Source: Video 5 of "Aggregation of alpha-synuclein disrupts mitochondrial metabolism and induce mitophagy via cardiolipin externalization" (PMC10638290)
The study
The authors use a light-induced protein aggregation (LIPA) tool, built on the plant photoreceptor domain CRYolig2, which is designed to cluster under blue light. Fused to mCherry and alpha-synuclein, a protein linked to Parkinson's disease, it lets them control aggregation with light and ask how aggregation, as opposed to overexpression, affects mitochondria.

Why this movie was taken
It belongs to a live-imaging series comparing different blue-light stimulation times. These are live human HEK cells stably expressing the control construct LIPA-Empty (CRYolig2 fused to mCherry, without alpha-synuclein), stimulated for 24 h. Red is the mCherry-tagged construct; green is mitochondria-targeted GFP (mitoGFP), co-expressed to mark mitochondria. Single merged panel. The methods give one 2 µm stack about every 2 s; the printed clock runs from 0.0 to 237.5 s over 96 frames, about 2.5 s apart (the legend says 5 min of imaging). Scale bar 10 µm. Any arrows were added by the authors.

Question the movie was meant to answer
How are the red construct and the mitochondria positioned relative to each other over time, and do they touch, and if so for how long?

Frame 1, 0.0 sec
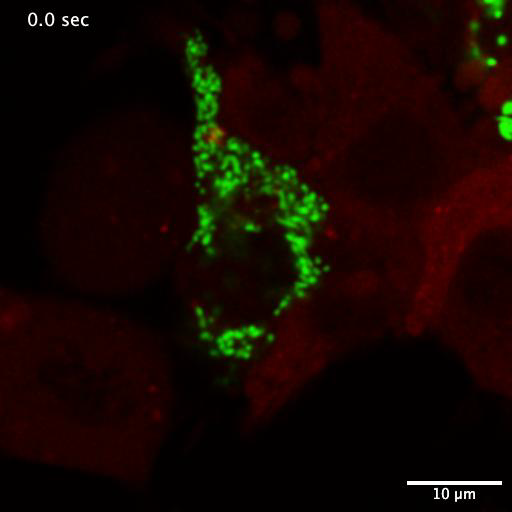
These HEK cells carry the control version of a light switch. CRYolig2, from a plant cryptochrome, absorbs blue light and self-associates. In other work on this construct in HEK cells, about half the cells form inclusions under continuous light, and these dissociate rapidly once the light stops (PMC8936469). Without alpha-synuclein to stabilise an aggregate, it tests what light and clustering alone do to mitochondria, organelles that normally move along microtubules, fuse, divide and briefly touch other structures.

After 24 h of stimulation, the construct remains mostly dispersed: mCherry fills the cytoplasm of several neighbours, at levels that differ between cells, and is weaker in their probable nuclei, with only a few small puncta. The central cell has strong mitoGFP and a dim but clear pool of diffuse mCherry, close to its dimmer neighbours. Its mitochondria are mainly short rods and dots, packed around a probable nucleus and into a tapering extension, with a few longer, curved ones. This looks fairly fragmented, but one frame cannot say whether light, expression or this cell's health is responsible.

One mCherry patch, about 2 µm across, lies among mitochondria at the base of the extension and partly overlaps their signal. It may be a CRYolig2 cluster, or construct held in a lysosome, where mCherry survives acid (PMC3931630). Overlap at this resolution shows proximity, not membrane contact; whether they stay together is the question to follow.

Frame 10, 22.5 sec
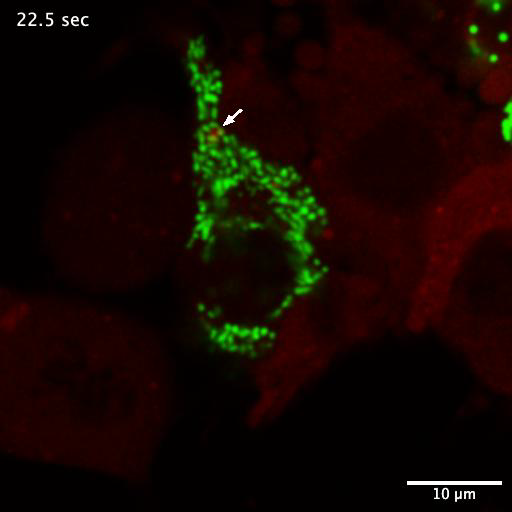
The mCherry patch and its neighbouring mitochondria stay together for the whole 22.5 s. The structure the authors now mark with an arrow remains at the base of the extension, while the mitoGFP rods around it rearrange. Its core now looks more compact, with mitochondria bordering it on several sides. That persistence argues against a chance passing, but in such a crowded neck the patch could simply be hemmed in; a tether is not shown.

Elsewhere the mitochondria make short, local shifts rather than long runs. Those at the far end from the extension loosen from a ring-like group into a flatter band, and along the near edge of the probable nucleus a short rod gives way to a thin row. Motor-driven movement probably contributes, though a small focus change could also reveal the row. The same caution applies to the bright punctum in the neighbouring cell, visible until about 20 s and then lost: it may have moved out of plane rather than dissolved.

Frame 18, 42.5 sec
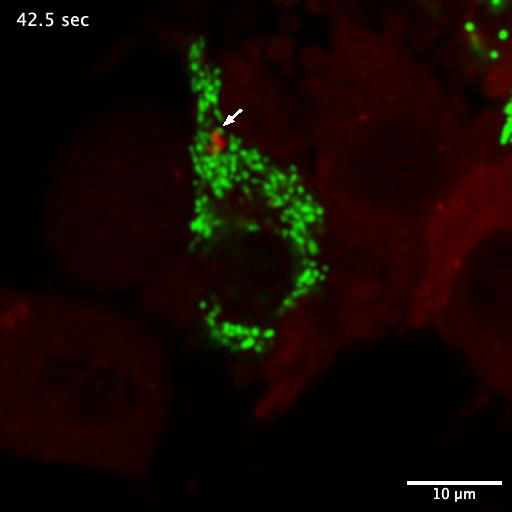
The mCherry structure stays among the mitochondria at the base of the extension, so their association now spans 42.5 s, but it is not rigid. From about 30 s it brightens and lengthens to roughly 2.5 µm, while its centre shifts about 0.8 µm toward the cell body. MitoGFP overlap, strong at 30 s, later shrinks mostly to its edges, suggesting a body nestled between mitochondria rather than inside one. The compact core noted earlier was therefore probably just a partial view of it.

The brightening is probably the structure rolling or drifting into focus. GFP excitation could also drive CRYolig2 to recruit some of this cell's dispersed construct, which the movie cannot exclude. A cluster and a loaded lysosome both remain possible.

The central cell also changes shape. At 37.5 s a small rounded bud, filled with diffuse mCherry and free of mitochondria, pushes out of its near-side margin, and by 42.5 s it is a broad lobe. This is probably a bleb, in which membrane loosened from the actin cortex fills with cytoplasm.

The mitochondria stay short and keep jostling: they pack more densely just below the structure, and a few dots beside the far-end group line up into a chain, which need not mean fusion. The thin row by the probable nucleus shortens, again perhaps through focus.

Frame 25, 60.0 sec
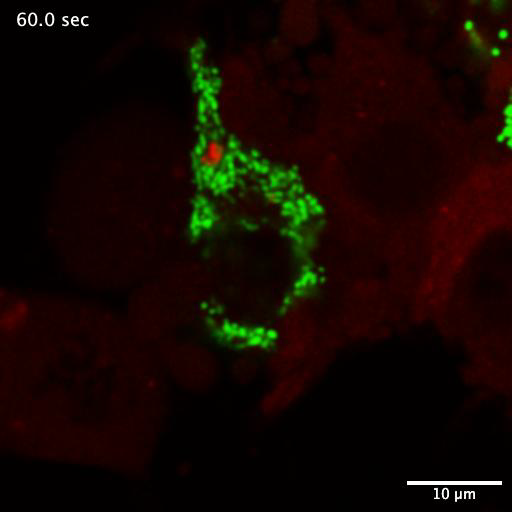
The mCherry structure stays among the mitochondria for a full 60 s, moving just over another 1 µm toward the cell body. From about 50 s a smaller lobe shows beside its bright part, and by 60 s it is a broader body, brighter than at any time so far. The lobes could be clusters coalescing, but one irregular body turning or coming into focus explains this equally well. Only about a tenth of it now overlaps mitoGFP, far less than an equal area of the surrounding pack (about 60%), while mitochondria still ring it, so the nestled arrangement is well supported. The authors' arrow, which marks what they call a contact, goes after 45 s, but the proximity does not.

A fainter mCherry spot becomes clearer among mitochondria on the cell's flank, so the marked structure may not be the cell's only one.

Mitochondria remain short. On that flank, a stretch of sharp rods becomes a haze by 60 s, suggesting they left the focal plane rather than broke down. The near-side bleb reaches about 5 µm within some 10 s of appearing, and from about 57 s a second rounded, mCherry-filled profile, about 5 µm wide by 60 s, swells below the cell. Its brightness matches the first bleb, so it probably belongs to this cell too. In other cells, blebs expand over 10–30 s before a new cortex forms inside (PMC4632591), which fits this pace.

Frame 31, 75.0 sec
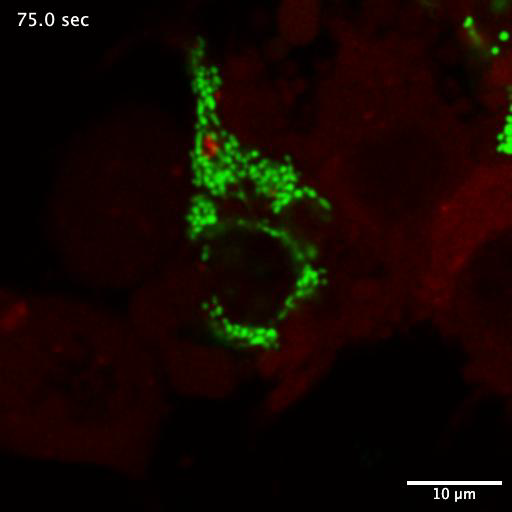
The mCherry structure is still nestled among mitochondria, extending the association to 75 s, but it has drifted back almost 1 µm toward the extension. This reversal suggests confined jostling rather than directed transport. It looks smaller and dimmer by 75 s, probably from turning or leaving focus. The fainter flank spot also stays beside mitochondria, though its signal is weak.

The larger change is around the probable nucleus. From about 67.5 s, isolated mitochondria give way to a thin, almost continuous mitoGFP arc along its edge, while the flank haze clears and a curved chain of rods borders a mitochondria-poor space. Mitochondria may be sliding along the nuclear envelope, but the extension's tip fades and the lower bleb-like profile widens to about 7–8 µm, while the near-side bleb stays expanded, so the cell's shape or height in the plane is probably changing too. Neither bleb carries mitochondria into it. The arc and a thin strand seen near 70 s show that not all mitochondria look like isolated dots, although a row of short ones could blur into a line; fusion is not shown.

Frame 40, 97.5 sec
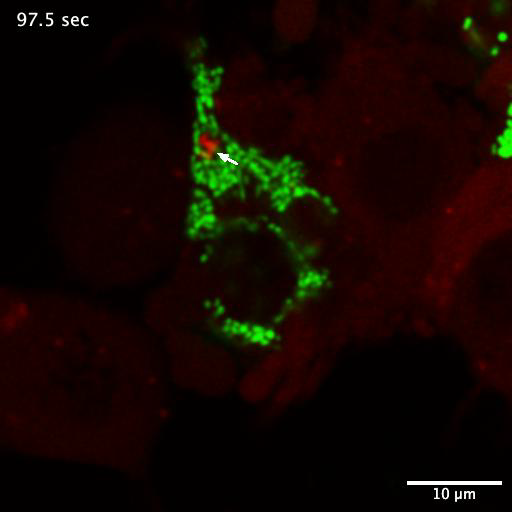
The mCherry structure keeps its place among the mitochondria, stretching the association to 97.5 s. It has almost stopped wandering, ending within about 0.3 µm of where it was, and it recovers brightness and breadth after the dim spell at 75 s, so that dimming was not dissolution. From about 92.5 s its side facing the cell body overlaps mitoGFP again, just where and when the authors' arrow returns. The overlap is modest, roughly a quarter of the body, well below that of the surrounding pack. Mitochondria there may be pressing against it or lying above or below it; the renewed overlap fits a shifting interface better than a fixed bond, but does not prove contact.

The mitoGFP arc along the probable nucleus thins and breaks into separate dots and short segments, which favours a row of short mitochondria over one fused tubule, though part may have left focus. Meanwhile, short strands reach from the pack below the structure into the mitochondria-poor space, and flank mitochondria look more rod-like and aligned. They are probably sliding along microtubules, while the larger groups hold their positions.

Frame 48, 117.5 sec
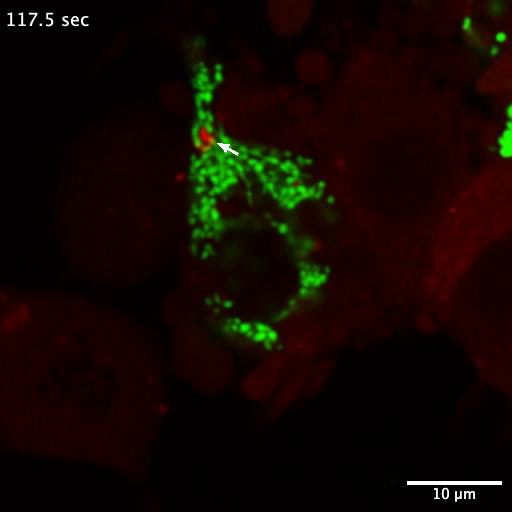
The mCherry structure is still lodged among mitochondria, taking the association to 117.5 s, and it shifts about 0.8 µm back toward the extension, gradually across the interval. MitoGFP overlap persists along its cell-body side as it moves and grows slightly, to about a third of the body, so the overlap seen from 92.5 s has lasted 25 s. That fits sustained close apposition, but the whole neck of mitochondria may be shifting with it, and contact remains unresolved. It dims slightly by the end, probably by turning or leaving focus.

Mitochondria also redistribute. Those on the flank spread until the gap separating them from the pack below the structure closes, while the opposite pack loosens into separate dots and its trailing chain shortens. Between them, a thin mitoGFP strand lengthens to roughly 4–5 µm and persists for several frames. It is probably a tubule extending along a microtubule or coming into focus, so some mitochondria seem to remain elongated, though aligned short ones could look similar. The perinuclear arc keeps fading.

The central cell's first bleb shrinks back toward the margin, about 80 s after it appeared, while the larger lower one stays full. In other cells, a cortex rebuilt inside a bleb pulls it back over 1–2 min (PMC4632591), so this is probably such a retraction. Rounded mCherry profiles also become clearer in neighbours near the extension, possibly blebs too.

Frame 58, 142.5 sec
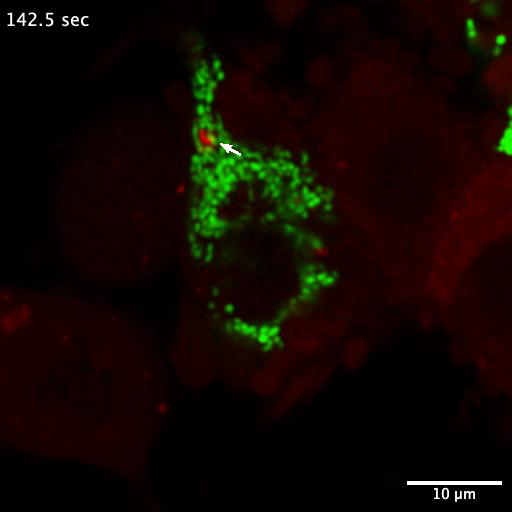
The mCherry structure remains among mitochondria, now for 142.5 s, and ends almost where it began, after an excursion of about 0.3 µm. MitoGFP overlap persists, about 50 s since it returned, but moves from the structure's cell-body end toward its flank side. The interface is therefore still being remodelled, as expected if mitochondria jostle around a confined body; a tether remains possible. By contrast, a small mCherry punctum at the cell's outer margin, away from mitochondria, creeps just over 1 µm toward the far end. It may belong to the neighbour, but it shows that not all such bodies are held still.

Another mCherry spot, beside the probable nucleus, sharpens from about 122 s. The mitoGFP haze next to it becomes a short strand ending near it by 142.5 s, probably because both come into focus, so this is a second case of proximity, not demonstrated contact.

The thin mitoGFP strand shortens and looks beaded from about 135 s, so it may have retracted, divided or tilted out of plane. Flank mitochondria spread outward, while the two packs now form a nearly continuous belt of short rods.

By 142.5 s the central cell's first bleb has gone, completing a cycle of roughly 100 s. The lower one is joined to the margin, with another lobe beside it at the far end, so blebbing continues around that end.

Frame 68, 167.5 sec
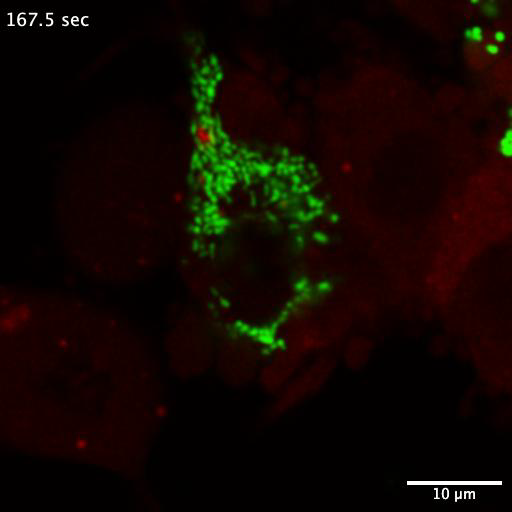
The mCherry structure is still lodged in the ring of mitochondria, an association now lasting 167.5 s, and has shifted by under 0.5 µm. MitoGFP overlap on its flank side persists throughout, now some 75 s after it returned, and still covers about 40% of the body at 167.5 s. The authors' arrow goes after 157.5 s, about 65 s after it returned, yet neither the overlap nor the surrounding mitochondria change with it, so its loss does not mark a visible separation. The apposition looks lasting; whether membranes touch is still unresolved.

The second pairing, beside the probable nucleus, is less durable in view: that mCherry spot fades from about 155 s while the adjacent strand becomes a short, isolated rod. Leaving focus explains this better than dissolution, since other puncta emerge in the mitochondrial pack and a neighbour.

Between the far-end and flank groups, mitochondrial haze resolves into beads, then a thin, nearly continuous bridge by 160 s. Mitochondria are probably aligning along a microtubule or coming into focus; fusion remains unproven. The outer-margin punctum creeps about another 1 µm toward the far end.

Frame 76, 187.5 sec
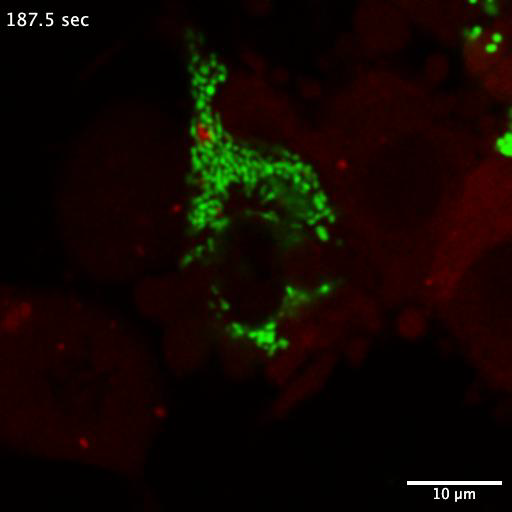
The mCherry structure keeps its place among the mitochondria, bringing the association to 187.5 s with only about 0.3 µm of drift. MitoGFP overlap still edges its flank and cell-body side, steady at about 40% of the body until a slight fall at the end, so this apposition has lasted about 95 s; contact remains unresolved.

The outer-margin punctum behaves differently. It jumps about 0.9 µm toward the far end between 167.5 and 170 s, then barely moves. Such stop-and-go movement suggests a motor-driven vesicle better than steady creep, although its identity is unknown.

Mitochondria also rearrange quickly. By 175 s, dots below the near-side pack become an oblique chain of short rods reaching the cell margin, while the far-end bridge dissolves into haze. Flank rods gather into a marginal band around a hazy zone, and a strand sharpens beside the probable nucleus. Sliding and changing cell height probably both contribute. A new lobe of mCherry-filled cytoplasm swells from the central cell's own near-side margin between about 172 and 178 s, close to where its first bleb had been, and rounded profiles also sharpen on neighbours. Renewed blebbing in this cell, perhaps stress-related, makes changes in its shape a likely part of the mitochondrial shifts.

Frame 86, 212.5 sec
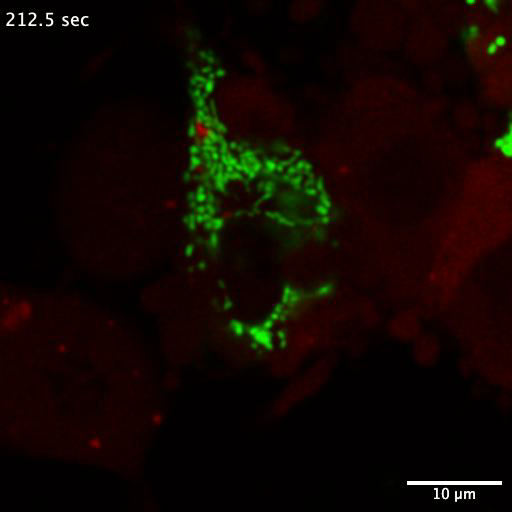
The central cell's mitochondria now show a clearly elongated population. The strand beside the probable nucleus lengthens, a thin branch from the mitochondrial pack reaches it by about 205 s, and by 212.5 s its flank-side part nearly joins the marginal band, about 6 µm away. In other cells, the kinesin KIF5B pulls thin tubules out of mitochondria along microtubules (PMC7478960); that or a focus change could explain this. The meeting point looks Y-shaped, then slightly gapped, so crossing or brief touching is as likely as fusion. The first impression of a fairly fragmented network was therefore incomplete.

The main mCherry structure stays nestled among mitochondria, extending the association to 212.5 s with about 0.4 µm of drift toward the extension. Its mitoGFP overlap, steady for over a minute, now falls from about a third to a quarter of the body, mostly after 207.5 s, so the flank interface loosens or leaves the plane although mitochondria still surround it. A fainter mCherry spot sits by the strand's near-pack end from about 192 s, a second proximity lasting some 20 s; contact is unproven.

The near-side pack and its oblique chain loosen into dots, while the far-end bridge returns as beads. The outer-margin punctum moves about 0.7 µm outward after 205 s.

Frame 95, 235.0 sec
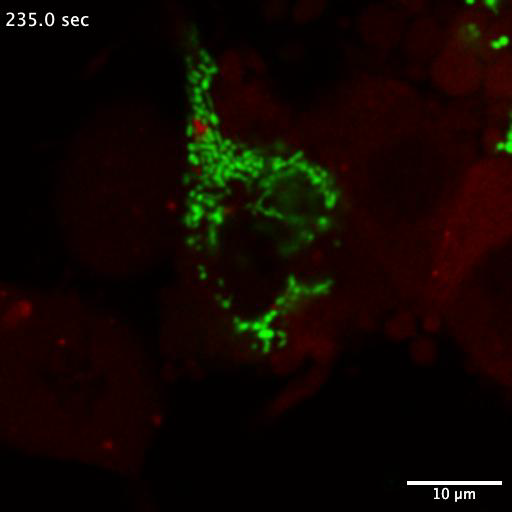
The main mCherry structure keeps its place among the mitochondria, so their association now spans 235 s, almost the whole recording, with about 0.4 µm of drift. The mitoGFP overlap stays low, so mitochondria border it more than they cover it. Its lasting proximity needs no alpha-synuclein, though crowding in the neck can still explain it and contact remains unresolved.

The shorter pairing by the strand partly ends. From about 220 s the strand's near-pack end breaks into faint dots and withdraws, leaving a gap of over 1 µm from the mCherry spot, which stays beside pack mitochondria. That pairing lasted roughly 25–30 s. The strand's other end also leaves the marginal band, while its junction with the branch persists as a V. Retraction, division or tilting out of focus could all explain this, but the link to the band now looks like passing proximity.

Far-end mitochondria resolve into branched rods, with faint mCherry emerging among them from about 227.5 s. A neighbour's punctum advances about 1.5 µm along its cell's edge in several steps, the largest about 0.6 µm in 2.5 s, a stop-and-go pattern that suits a motor-driven vesicle.

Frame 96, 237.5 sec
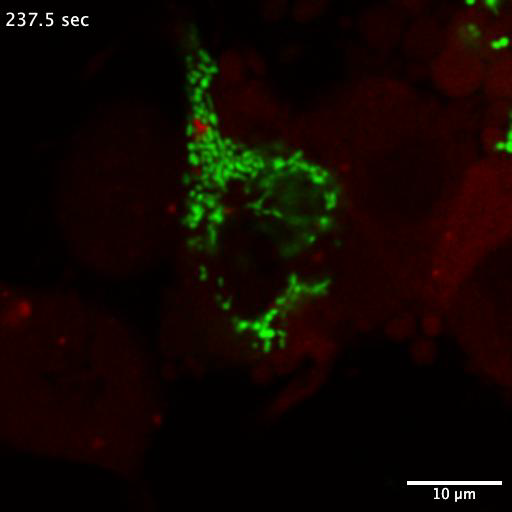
The main mCherry structure ends the recording nestled among mitochondria at the base of the extension, so the association covers all 237.5 s. Its position barely changes in this last step, while mitochondria around it were remodelled throughout. That makes stable proximity the main finding for this one structure in a control cell, whether by crowding or a tether; membrane contact remains unresolved, and whether the body is a CRYolig2 cluster or a loaded lysosome is still open.

The punctum that had been advancing along a neighbour's edge reverses by about 1.3 µm in 2.5 s, away from the central cell, and looks dimmer and broader. At roughly 0.5 µm/s, undoing most of its last 22.5 s of progress, this fits switching between opposed motors, with a drift out of focus, better than a fixed aggregate, though one step cannot prove it is the same body.

The lower arm of the V-shaped mitochondrial junction now looks beaded and nearly detached. This weakens the case for stable fusion there, but one frame cannot separate division from tilting.

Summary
CRYolig2 clusters under blue light; this control lacks alpha-synuclein, so the movie shows how its mCherry-tagged construct sits among mitochondria after 24 h of stimulation. Most mCherry stays diffuse. The central cell has strong mitoGFP, a dim diffuse mCherry pool and one conspicuous mCherry body at the base of its extension.

That body moves about 2 µm toward the cell body by 60 s, returns most of the way by 117.5 s, then drifts slowly toward the extension by over 1 µm. Its brightness and shape vary, probably through turning and focus, and it dims late, partly from bleaching, since neighbours' diffuse mCherry also falls by about a quarter. Mitochondria surround it throughout and keep rearranging, so it looks confined but not rigidly fixed.

Mitochondria begin mainly as short rods and dots. They gather into a perinuclear arc around 75 s and a nearly continuous belt by 142.5 s; a thin strand and branch form a Y or V by 212.5 s, and branched rods appear at the far end by 237.5 s. Meanwhile the central cell blebs: one lobe grows from 37.5 s and is gone by 142.5 s, a second swells from about 57 s, and another grows near 175 s. Microtubule-based sliding probably contributes to the mitochondrial changes, as do changes in cell shape. Fusion and division were not shown.

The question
Partly. The main mCherry body stays beside or among mitochondria from 0 to 237.5 s. The authors' arrows, which they call individual contacts, mark it at 22.5–45 s and 92.5–157.5 s, about 22 and 65 s. Overlap with mitoGFP changes: over half the body to about 30 s, only 10–30% from about 47.5 to 90 s, up again from 92.5 s, about 40% from 140 to 185 s, and about a quarter from 212.5 s. It does not drop when the second arrow goes. After 42.5 s overlap stays below that of an equal area of the surrounding pack, so the body sits between mitochondria rather than within them. A fainter spot stays by a strand end for about 25–30 s, until that end withdraws after 220 s. These are proximity times, not contact times, because light microscopy cannot resolve membrane apposition and crowding could hold the body there. One control cell cannot show what alpha-synuclein adds.

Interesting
1. Thin mitochondrial strands coexist with short rods, clearest from 187.5 to 237.5 s. They could be tubules pulled out by motors, as KIF5B does in other cells (PMC7478960), or a fusion-competent subset. I am moderately confident they are elongated, but not that they fuse. Photoactivatable matrix GFP would test continuity, and nocodazole the need for microtubules.

2. The main body could be a light-induced cluster or lysosomal mCherry; I am unsure. The series' unstimulated control cell shows no comparable body, while the alpha-synuclein cell at 24 h has several, some larger. That suits clustering, but one cell each is weak evidence. LAMP1 labelling, or dissolution in darkness under mCherry-only imaging, would separate these; LIPA-Empty inclusions dissociate rapidly once light stops (PMC8936469). Other puncta travel in steps and reverse, so vesicles may be present too; tracking with nocodazole would help.

3. The central cell and probably its neighbours bleb, and a separate mitoGFP-positive cell has round mitochondria. Expansion in about 10 s and loss within about 100 s fit the bleb cycle in other cells (PMC4632591). I am fairly confident of blebbing, but not of its cause, which could be light, expression or imaging stress. It could also shift mitochondria and focus, so part of the apparent motility may be the cell changing shape. An actin label with a ROCK inhibitor would test that; unstimulated and untransfected controls, with TMRM and annexin V, would test stress.

